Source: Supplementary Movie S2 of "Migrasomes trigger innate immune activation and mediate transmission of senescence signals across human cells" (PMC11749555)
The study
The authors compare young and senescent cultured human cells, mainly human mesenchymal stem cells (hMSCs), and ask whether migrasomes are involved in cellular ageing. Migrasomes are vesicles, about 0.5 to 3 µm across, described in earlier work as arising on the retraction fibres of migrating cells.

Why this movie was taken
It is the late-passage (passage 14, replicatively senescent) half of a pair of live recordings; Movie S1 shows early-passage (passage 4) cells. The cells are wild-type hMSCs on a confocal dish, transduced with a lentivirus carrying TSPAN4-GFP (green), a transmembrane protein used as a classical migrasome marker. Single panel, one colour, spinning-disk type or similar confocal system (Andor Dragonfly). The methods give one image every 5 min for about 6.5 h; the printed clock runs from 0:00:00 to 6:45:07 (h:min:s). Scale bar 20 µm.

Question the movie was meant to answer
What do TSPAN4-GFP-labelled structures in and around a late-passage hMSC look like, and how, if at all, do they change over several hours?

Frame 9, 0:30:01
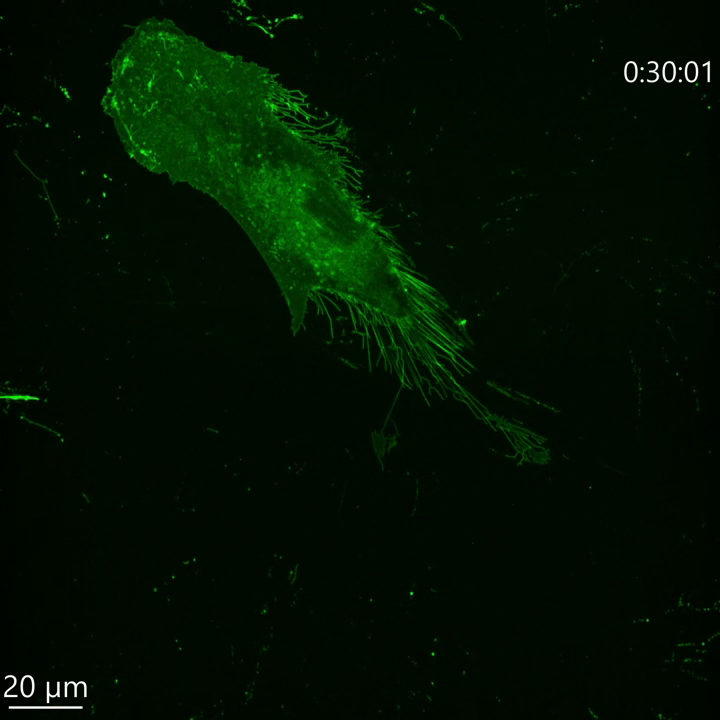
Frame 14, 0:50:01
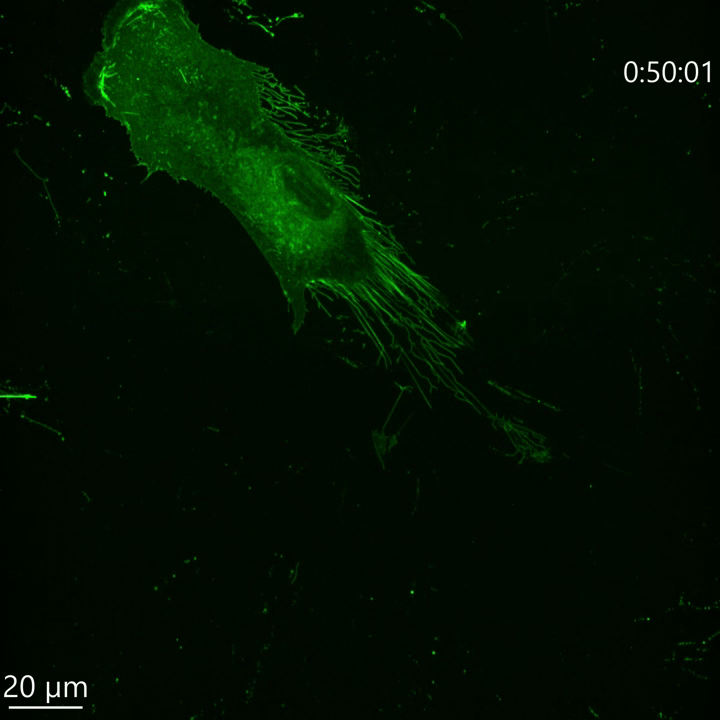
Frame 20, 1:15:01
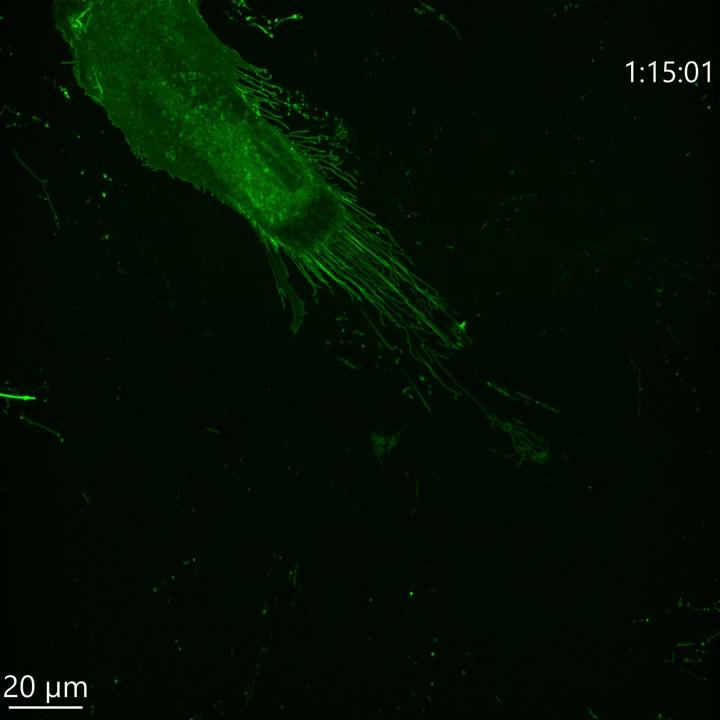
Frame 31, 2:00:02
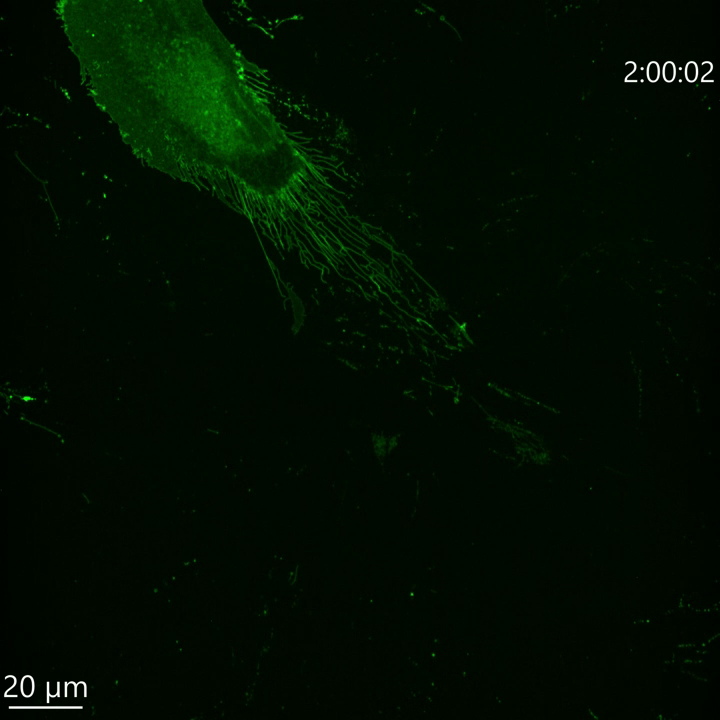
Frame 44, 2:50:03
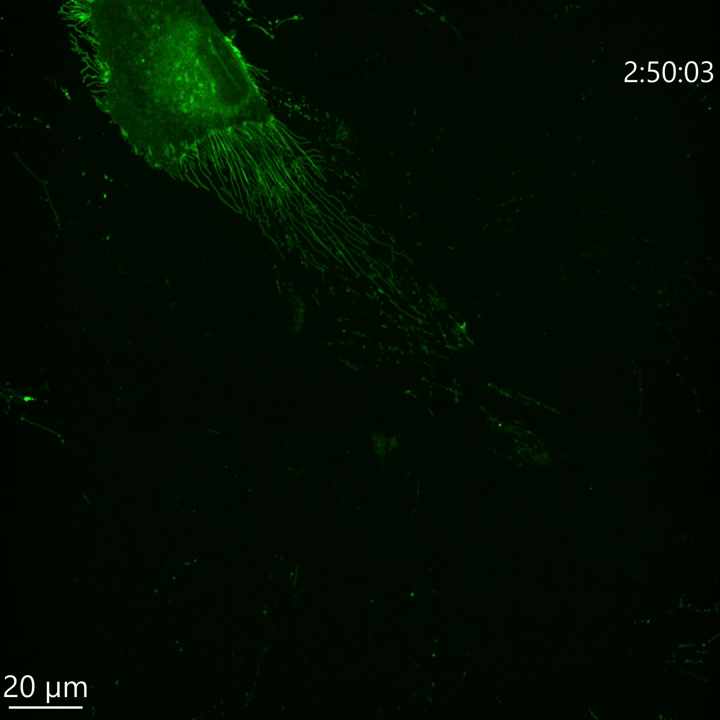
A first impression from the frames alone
Stranded membrane sheets turn granular at about the time they lose their last link to the cell. Seen: the side patch is a smooth triangle with a strand at 0:55 and a smaller cluster of grains at 1:05 to 1:15, once the strand is gone. The extension remnant is smooth at 2:00 with its tether reaching it. At 2:05 the tether seems to stop just short of the patch, and the patch is already grainy. Both grainy remnants then persist for hours without being lost. Inference: loss of connection, and so of tension or lipid exchange with the cell, may make flat adherent membrane break into vesicle-like units still stuck to the dish. This would be shedding from a sheet, distinct from swelling on a fibre. Two patches are too few to establish a link, and a faint tether contact could be missed.

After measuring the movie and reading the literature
Membrane patches left behind suddenly turn grainy
Two flat pieces of membrane stranded on the dish by a crawling aged human stem cell turned abruptly from smooth to lumpy in the same few minutes as a strand at their edge let go, but earlier strand losses had no such effect and the timing did not match final separation from the cell.

A late-passage stem cell crawling away leaves flat pieces of membrane on the dish. Of four examined in this one cell, two go from smooth to grainy within one imaging interval, one (the tail tip) does so gradually, and one small neighbour shows no clear step. In the two abrupt cases granularity rises from 0.11 to 0.24 (side patch, 1:05) and 0.10 to 0.33 (extension, 2:05), the largest steps in their series. Total signal hardly changes, so signal is redistributed. The texture persists for hours, and drift, repeated frames and compression do not explain it. The observation stands.

The cause is untested: it needs strand cutting, faster imaging, a cytosolic marker and electron microscopy. The stated link to final separation does not hold as a common rule. The side patch is visibly cut from the cell by 0:50, still smooth at 0:55, and grains at 1:05. The extension grains at 2:05 while still joined, and its link reaches background only about 2:35. A faint residual link to the side patch is not fully excluded, as values at 0:50-1:00 remain above empty background.

Both abrupt changes do fall in the same interval as a strand leaving that patch. But strand loss alone is not enough. The side pair had already lost two strands and the extension about two, all without graining, and the small neighbour lost its strand without a step. For the side patch it was the last strand that mattered; for the extension it was the outer of two. In the early-passage movie a patch isolated from the start shows no such conversion in 6.75 h, though its history is unseen.

My preferred reading, at about 45%, is that local mechanical release lets the sheet retract between its adhesions into lumps. Local rupture that drops the strand, about 30%, would also explain why earlier losses did nothing; 5-10 min sampling cannot order cause and effect. Uneven TSPAN4 in an intact sheet is also open.

The source paper does not mention this in the passages read; Supplementary Fig. S1C reprints the movie but follows the fibres. The nearest known case is the sheet left by dying cells that rounds into attached vesicles, with bead formation on broken fibres as a tubular relative. What remains new is two abrupt conversions beside a cell that goes on migrating: a new case of a known kind.

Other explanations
1. Local rupture, lysis or collapse of the sheet comes first and drops the strand, about 30%. For: same interval, so order is unresolved; explains why earlier strand losses did nothing; membrane rupture is known for migrasomes. Against: no cytosolic marker, no direct sign of leakage.
2. Loss of continuity and exchange with the cell (first reader's idea), about 12%. For: side patch grains 10-15 min after visible separation, a possible delay. Against: extension grains before its last visible link goes; isolated S1 patch does not convert, though its history is unseen.
3. TSPAN4 clustering or an adhesion imprint in a still continuous sheet, about 10%. TSPAN4 clusters on flat membrane under shear. Not excluded with one marker.
4. Artefact (codec, focus, drift, bleaching), about 3%. Against: full-field drift 0.2 px or less, the two patches change an hour apart, pattern lasts hours, and the large image refresh at frame 14 gives no step.

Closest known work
Nearest, opened at passages: PMC12528690. Flat sheet-like membrane left on the dish rounds into discrete attached vesicles of about 2 µm; its discussion adds that in healthy cells deposited membrane also rounds into adherent vesicles. Differs: apoptotic cells, after phosphatidylserine exposure. Left as new: only an abrupt sheet conversion beside a cell that goes on migrating, in the same interval as a strand leaving the patch, n = 2.
PMC11473597, opened at passages: retractosomes, 50-250 nm beads formed within minutes on broken fibres. Same: fragmentation with breakage. Differs: tubes, smaller.
PMC9950420, opened at passages: a tension rise swells tubes, TSPAN4 stabilises them; TSPAN4 also clusters on flat membrane. Differs: tubes, and rising tension.
PMC10431708, opened at passages: anchored fibroblast tracks, occasional pearling, migrasome rupture. Differs: tubular network, stable for days.
PMC7806483, not opened: neutrophil-derived trails.

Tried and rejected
Drift, duplicate frames, codec refresh: do not explain the steps. Debris-only registration jumped by up to about 2 px between some frames and was too faint to trust. Last link to the cell as the common trigger: rejected, opposite order in two patches. Any strand loss as trigger: rejected, earlier losses had no effect. Separation as sufficient: the S1 patch argues against it, though its CV drifts 0.35 to about 0.6 with a rough background; earlier crops missed it. Threshold connection test depended on threshold for the side patch (linked at 14, cut at 16 and above, frames 14-16). In a check two empty-area controls gave 0-1.0, but a third, badly placed box gave up to 21.2, most likely because it overlaps the fibre trail, and is not a valid control; values of 4-6 at 0:50-1:00 are above empty background, so a faint link is not fully excluded.

